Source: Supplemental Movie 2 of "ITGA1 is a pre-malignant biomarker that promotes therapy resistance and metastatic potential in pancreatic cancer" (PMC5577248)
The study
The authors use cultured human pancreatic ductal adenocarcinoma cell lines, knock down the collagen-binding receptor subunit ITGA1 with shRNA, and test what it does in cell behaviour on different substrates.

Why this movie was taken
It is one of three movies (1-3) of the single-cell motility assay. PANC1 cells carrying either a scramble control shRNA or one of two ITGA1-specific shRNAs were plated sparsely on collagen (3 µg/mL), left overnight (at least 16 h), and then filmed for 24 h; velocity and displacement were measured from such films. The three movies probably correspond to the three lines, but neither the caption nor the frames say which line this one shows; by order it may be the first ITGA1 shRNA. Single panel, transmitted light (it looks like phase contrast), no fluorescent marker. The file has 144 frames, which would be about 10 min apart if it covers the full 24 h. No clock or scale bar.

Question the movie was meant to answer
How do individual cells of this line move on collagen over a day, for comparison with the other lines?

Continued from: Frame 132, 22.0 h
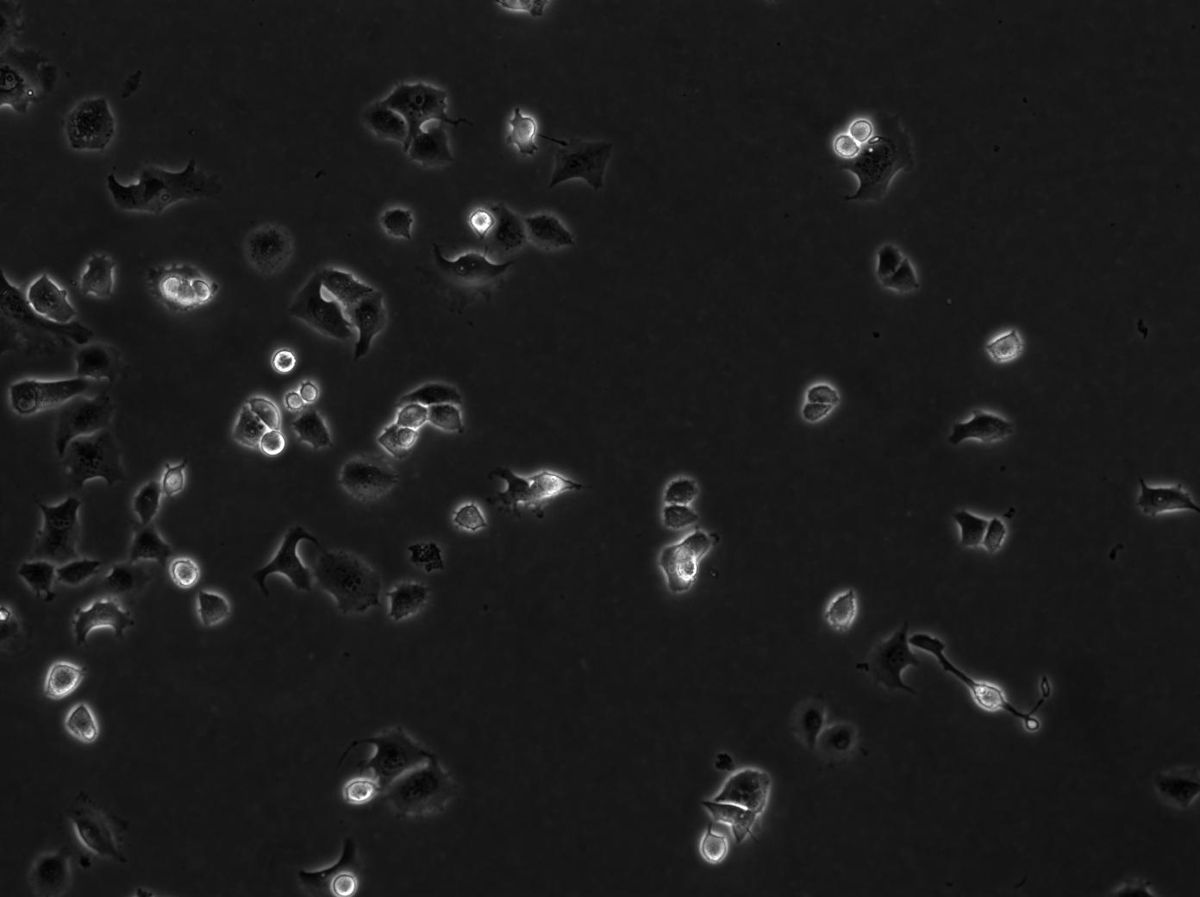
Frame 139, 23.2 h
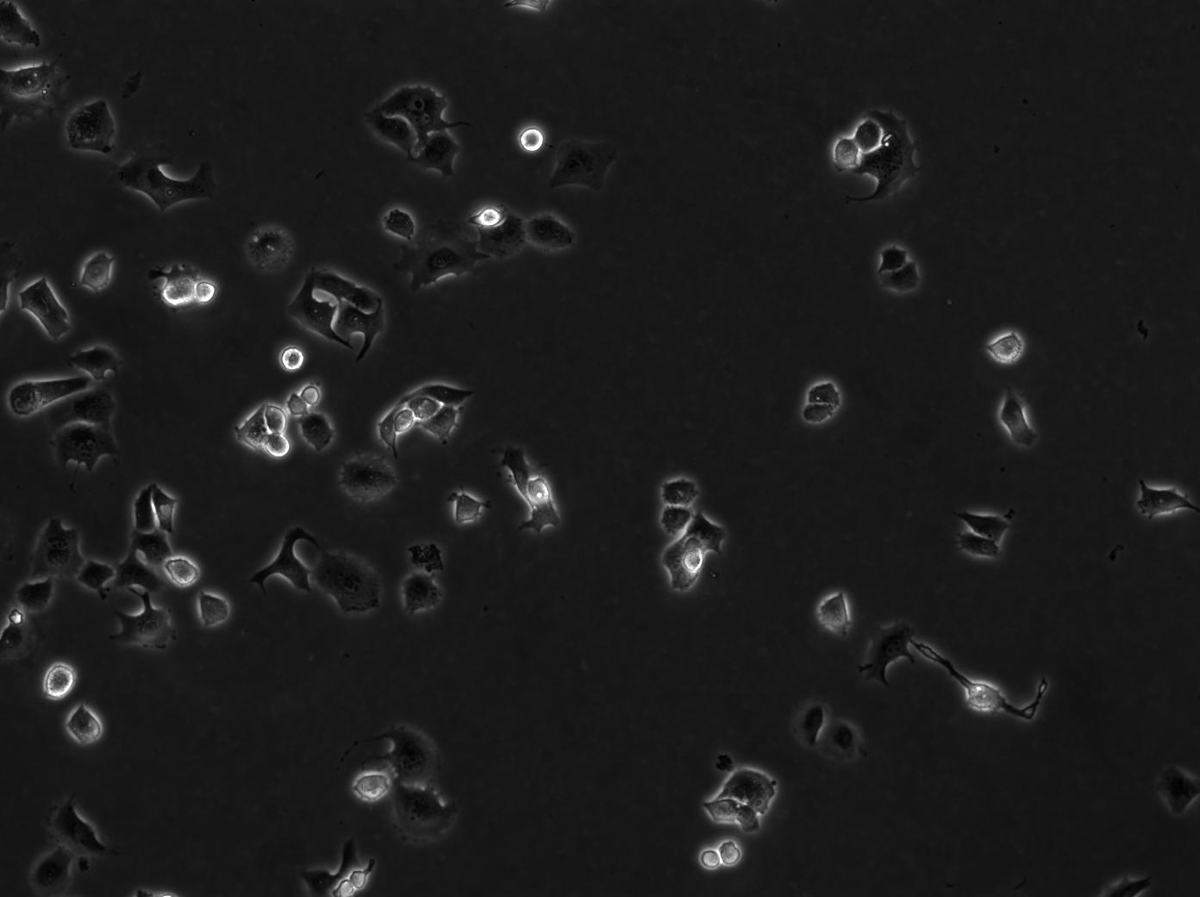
Crawling fronts form here but rarely last, which helps explain how an active cell gains little net distance. The crescent below the upper-central chain loses its lamella by 22.3-22.5 h, stretches back toward the bright sphere, and is broad again beside it by 23.2 h. The lower-left crescent first crawls up against the group above by 22.5 h, then opens a broad lamella on its far side by 22.8 h; by 23.2 h its concave rear faces the group, held by thin processes. Local shifts in actin protrusion and myosin pulling probably cause both reversals.

The bottom group's balled cell detaches, then becomes two bodies by 23.0-23.2 h, supporting mitosis. The upper-right daughters flatten against the broad cell, confirming viable re-adhesion.

Other rounding is brief: an elongated right-hand cell balls up at 22.8 h and respreads undivided, reoriented, by 23.2 h. The small upper pair's bright cell instead releases its thread and becomes a smooth sphere, either entering mitosis or losing grip.

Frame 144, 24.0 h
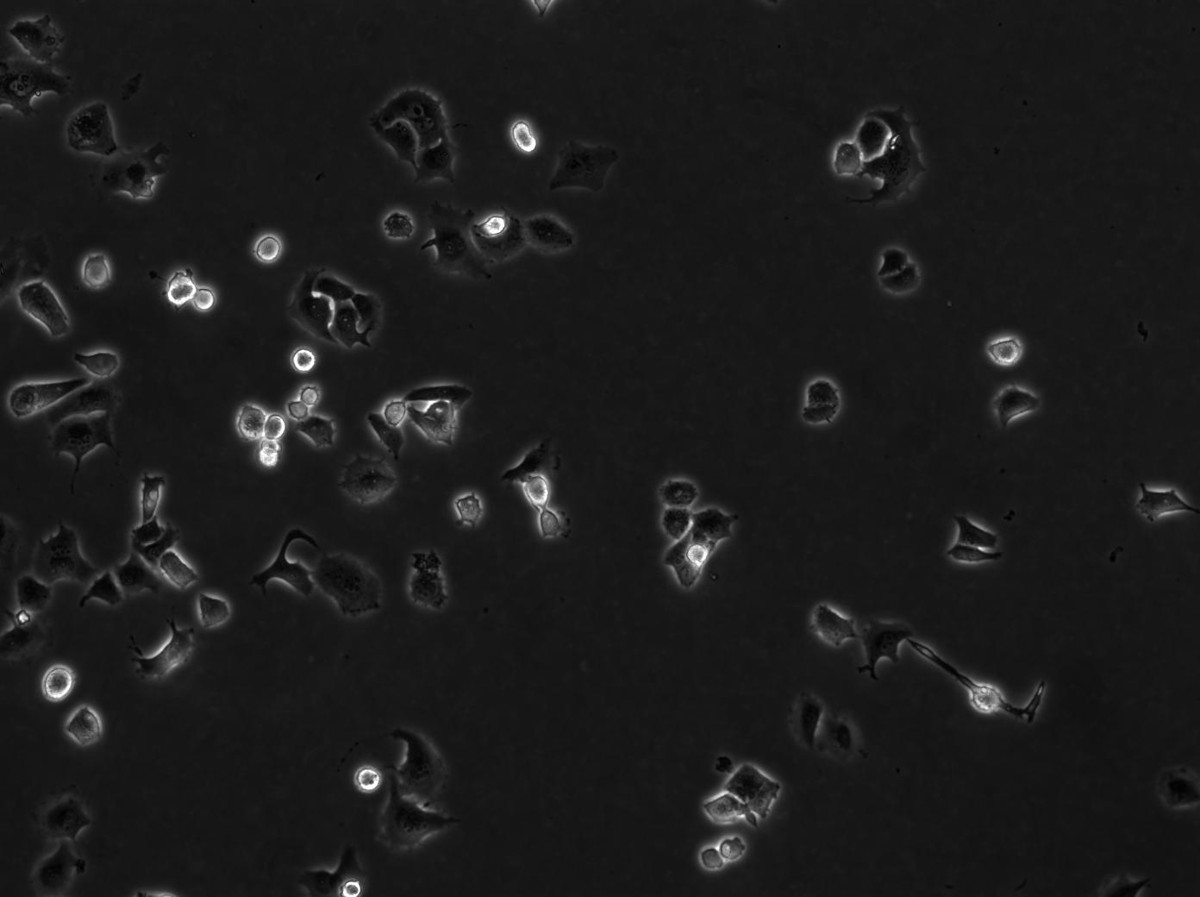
The day ends as it ran: cells keep dividing and remodelling their grip, while new fronts seldom carry them far. The smooth sphere released from the small upper pair elongates at 24.0 h, which favours mitosis over simple loss of grip, though the film stops before a furrow shows. An isolated flat cell left of the upper-central chain draws in its edges from about 23.5 h to a sphere by 24.0 h, and the bright cell of the lower pair rounds by 23.5 h; both may be entering mitosis. A round body in the left-centre cluster is drawn out at 23.3 h and breaks into small, unequal lobes, from either division or apoptosis.

The lower-left crescent completes its turn: it releases the group above and follows its new lamella nearly a cell length away. The upper-central chain's broad cell throws out a long process by 23.7 h and withdraws it by 24.0 h. Polarity, not only adhesion, therefore seems short-lived here; whether α1 loss contributes requires the other lines and this film's identity.

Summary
PANC1 cells on collagen alternate between gripping and spreading, contracting, and rounding up to divide. Known integrin-actin coupling explains how adhesion and myosin pulling could drive these changes, though neither was imaged. Most cells were already spread at 0.0 h, so this line can adhere. Early activity was mainly edge remodelling. The left-edge crawler polarised by 4.9-5.7 h but collapsed by 6.0 h and reversed. The left-hand tangle moved more productively at 8.6-9.1 h, and one of its neighbours apparently left the field after 10.4 h. Divisions continued throughout, with many attempted nearly together at 16.8-18.3 h. Mitotic cells rounded, split, sometimes blebbed (9.4, 12.8 and 20.3-20.5 h), then respread, some within an hour and others only much later. At least four splits appear to have reversed (1.0-2.2, 9.6-11.4, 17.0-19.6 and 17.5-19.0 h), and a three-lobed figure fused to one outline (18.3-19.5 h). Some spheres stayed round for many hours. Strong crescent-shaped polarity appeared at 21.8 h, yet that cell had returned beside its neighbour by 23.2 h. By 24.0 h the islands held more cells, while fronts were still forming and collapsing.

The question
Partly. Cells of this line are active but mostly local: they protrude, contract, pivot and reverse, usually within about a cell length. Isolated cells or small clumps moved a median of about 4% of their outline's diameter in 1 h and 8% in 4 h; the fastest tenth moved over a third of a diameter in 4 h. A minority truly crawl, as at 4.9-5.7, 8.6-9.1 and 10.4 h, but reversals at 6.0-7.7 and 22.3-23.2 h show why path length can exceed displacement. Measured the same way, Movie 3 is similar (about 5% in 1 h), whereas Movie 1 cells move about four times farther and often form long spindles. That would fit Movie 1 as the control and the other two as knockdowns, but the films carry no line names. Each is one field, Movie 1 is denser with few isolated cells to track, and crowded cells were excluded, so this cannot establish that ITGA1 loss slows migration.

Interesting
1. Division often goes wrong. Four cells split and become one again, and at 8.4-8.6 h one long-rounded cell seems to give about four bodies, several of which later spread. In fibroblasts, reducing β1 integrin left about 26% of cells binucleate (PMC4571092), and in lung cancer cells integrins at the furrow support cytokinesis (PMC3742740). Weak grip could contribute here; illumination stress or PANC1's own instability could too. Moderate confidence in regression, low in cause; the other films were not scored. Test: nuclear, membrane and tubulin reporters in all three lines.

2. Re-adhesion times differ greatly. Daughters at upper left flatten within about an hour (20.1-20.8 h); the isolated pair right of centre, divided by 12.9 h, is still rounded at 19.6 h and flattened by 24.0 h. A ball that failed to divide stayed round from 2.2 to 13.8 h, then spread within about 20 minutes. Differences in integrin activation or matrix contact could explain this. High confidence in the delays. Test: image active β1 integrin and collagen through division, comparing all three lines.

3. Polarity can collapse after rear release (6.0, 9.4 h). Tail tension may help sustain the front, or contraction may cause both changes. Moderate confidence in the sequence, low in the cause. Test: sever tails by laser while imaging Rac activity and myosin.

